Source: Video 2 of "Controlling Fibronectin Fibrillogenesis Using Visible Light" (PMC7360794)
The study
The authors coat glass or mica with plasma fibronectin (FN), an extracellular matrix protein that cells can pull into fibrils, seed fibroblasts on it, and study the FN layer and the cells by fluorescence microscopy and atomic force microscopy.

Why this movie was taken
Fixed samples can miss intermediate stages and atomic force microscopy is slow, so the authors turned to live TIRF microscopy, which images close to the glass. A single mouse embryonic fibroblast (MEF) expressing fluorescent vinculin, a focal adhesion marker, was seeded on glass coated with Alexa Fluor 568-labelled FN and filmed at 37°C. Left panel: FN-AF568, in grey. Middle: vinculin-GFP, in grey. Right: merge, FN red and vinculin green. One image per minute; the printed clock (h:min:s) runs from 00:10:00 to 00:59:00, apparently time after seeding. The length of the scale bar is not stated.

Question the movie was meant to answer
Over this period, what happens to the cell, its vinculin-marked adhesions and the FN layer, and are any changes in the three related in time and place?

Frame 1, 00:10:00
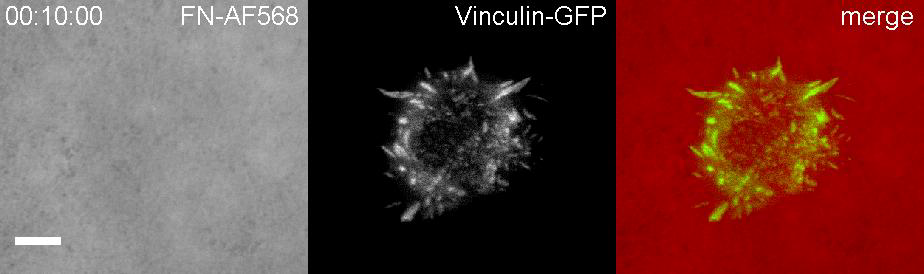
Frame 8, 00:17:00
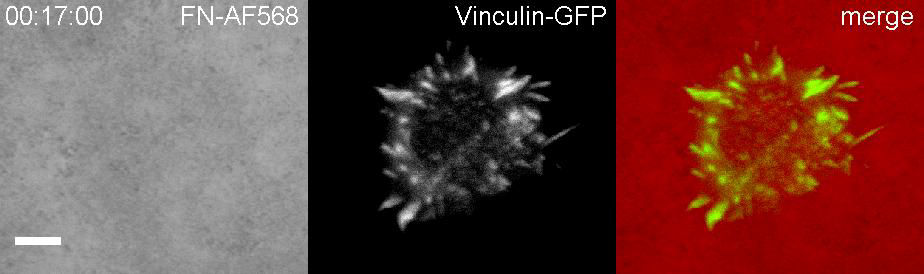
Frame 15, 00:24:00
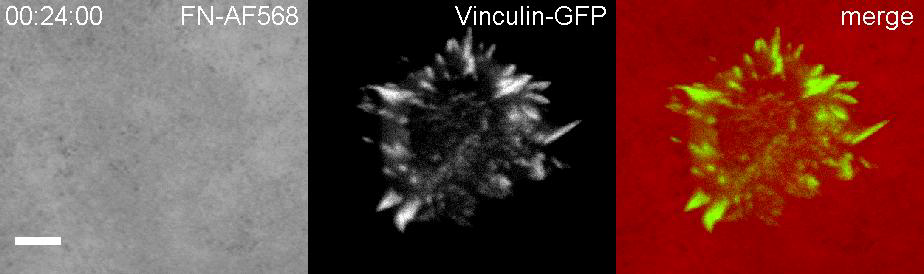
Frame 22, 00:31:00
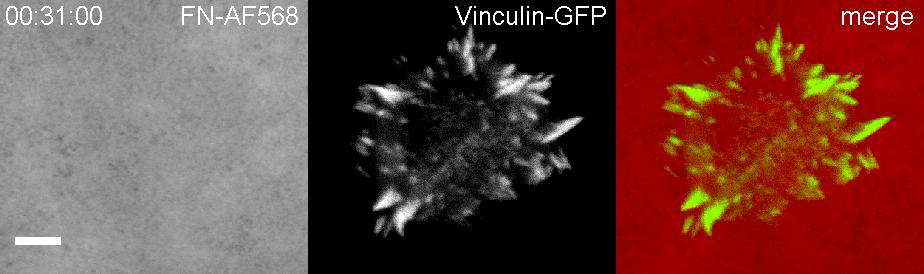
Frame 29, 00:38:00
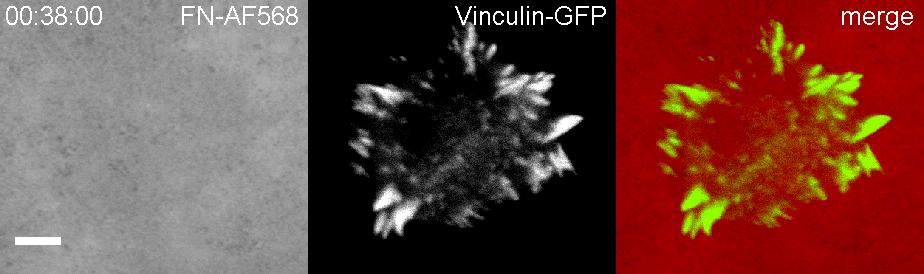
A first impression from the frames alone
Adhesions assemble, grow and persist on fibronectin for 49 min, yet no fibrils or cleared tracks appear. Seen: vinculin-rich adhesions persist for tens of minutes and the cell spreads to an angular outline, while the fibronectin grain stays in place with no bright streaks or adhesion-shaped dark areas. Known: fibroblasts usually begin pulling adsorbed fibronectin into fibrils within this kind of period, and in the companion movie imaged every 30 min with an oxygen scavenger and Mn2+, streaks are present by 30 min. Inference: remodelling is selectively blocked while adhesion and spreading continue. Repeated fluorescence excitation of the dye-labelled layer is a serious candidate, for example through reactive oxygen species or photo-crosslinking of fibronectin. Strong adsorption, cell type or low force could also explain it. If light is the cause, live imaging suppresses the very process it was meant to record.

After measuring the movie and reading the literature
Imaging light stops cells pulling fibronectin into fibrils
One fibroblast spreads and builds lasting anchors for 49 minutes on dye-labelled fibronectin without pulling any visible fibrils, and the source paper shows with controls that the imaging light makes the fibronectin layer resist remodelling.

Fibroblasts normally grip adsorbed fibronectin (FN) and drag it into fibrils. The first reader noted that here adhesions grow on FN that never changes, and suspected the imaging light.

First, the limits. The movie has one cell and no unlit control, and nobody scanned this cell by AFM. It shows that visible fibrils are absent, not why.

The observation holds. All 11 late adhesions persist for 21-50 min, and none of the 11 gains a significant streak. After correcting 3.6 px of drift, the FN texture is nearly the same at the end as at the start (correlation 0.92, and 0.89 under adhesions). The same streak detector rises about fivefold by 30 min in Movie 4, where fibrils are plain. Injected streaks are found at 20% contrast and missed at 5%, so faint nanofibrils remain possible.

Some measurements go the other way. Three of 11 adhesions change FN contrast nominally, in mixed directions, and none survives correction. FN dims by 1-5% under newly covered margins (p=0.002 against shifted masks). The dimming starts before vinculin arrives and does not follow vinculin closely; its largest patch has little vinculin. Fig 7A shows a similar faint rim on lit FN. Optical or normalisation effects explain it as well as FN loss, so I do not promote it.

The interpretation is right, but the proof lies in the source paper, titled 'Controlling Fibronectin Fibrillogenesis Using Visible Light'. It presents this movie as a failed imaging attempt that led to the finding. On the same substrate, fibril-free discs match the filmed fields while remodelling elsewhere is normal (Fig 2B). FN lit before seeding is also not remodelled, which argues against damage to the cell (Fig 2C). Seconds of blue light suffice, and unlabelled FN is affected too (Fig 4). Oxyrase weakens the effect (Fig 6A). Lit FN needs more tip force to rearrange (Fig 5). In Movie 3, one event, fibrils do not extend past the margin present when light came on. Movie 4 alone would be a poor control, because cell, dye, medium and manganese all differ.

The chemistry is open. The authors mention cross-links, yet lit FN still rearranges at high force while glutaraldehyde-fixed FN does not.

I viewed all seven figures. The supplement's captions were read, but its images could not be displayed.

Verdict: a real effect with the correct leading explanation, already the central published result. As a new lead it has almost no value.

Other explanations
(1) Light damage to the cell, or low force. For: one imaged, transfected cell; force not measured. Against: it spreads and builds adhesions; FN lit before seeding is also not remodelled by cells kept in the dark. About 0.03. 
(2) Strong adsorption, dye or cell line. For: Movie 4 differs in cell, dye, medium and Mn2+. Against: MEFs make fibrils on labelled FN in the incubator and outside the lit discs on the same substrate. About 0.02. 
(3) Too early. For: only 49 min filmed. Against: incubator MEFs have fibrils at 1 h (Fig 1; the text gives 4 h for the Fig 1B experiment while its caption gives 1 h, checks onward and 23, and Fig 1C is 1 h); pre-exposed FN resists up to 72 h. About 0.02. 
Separate question, whether weak nanofibrils exist below detection: not excluded by pixels; the 5x image would not resolve them either. 
Chemistry rivals: covalent crosslinking is proposed as one possibility by the authors, but lit FN still rearranges at 6 nN while glutaraldehyde-fixed FN does not, unresolved. Heat: heat-denatured FN forms no fibrils at any force, unlike lit FN, and a cold light box also inhibits, unlikely.

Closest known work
PMC7360794 (opened, the source): same movie, same claim, same mechanism, with controls; nothing of the reader's claim is left as new. PMC5109969 (opened at passages): crosslinker in the underlying polymer reduces material-driven FN network assembly; no light and no cell pulling, a loose analogy. PMC8718804 (not opened, abstract only): blue light changes PC3 cell motility, an effect on cells rather than matrix. PMC11503488 (not opened, abstract only): dye-generated singlet oxygen causes phototoxicity. PMC3090403 (not opened, abstract only): surface chemistry affects remodelling of adsorbed matrix protein. No independent report of light-blocked FN fibrillogenesis turned up in the searches.

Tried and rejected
Unregistered texture correlation (0.51 early-late) looked like FN change but was mainly drift; registration raised it to 0.92. Adhesion-specific darkening or brightening: 3 of 11 nominally significant, mixed sign, 0 of 11 after correction; pooled p 0.027 unregistered, 0.048 registered. Dimming as a step at vinculin arrival: a ramp that begins earlier, p=0.034. Dimming as a simple cell footprint: one upper-left patch with little vinculin dims most (-6 to -8), and a lower-left patch dims late with none. Bleaching: not measurable.

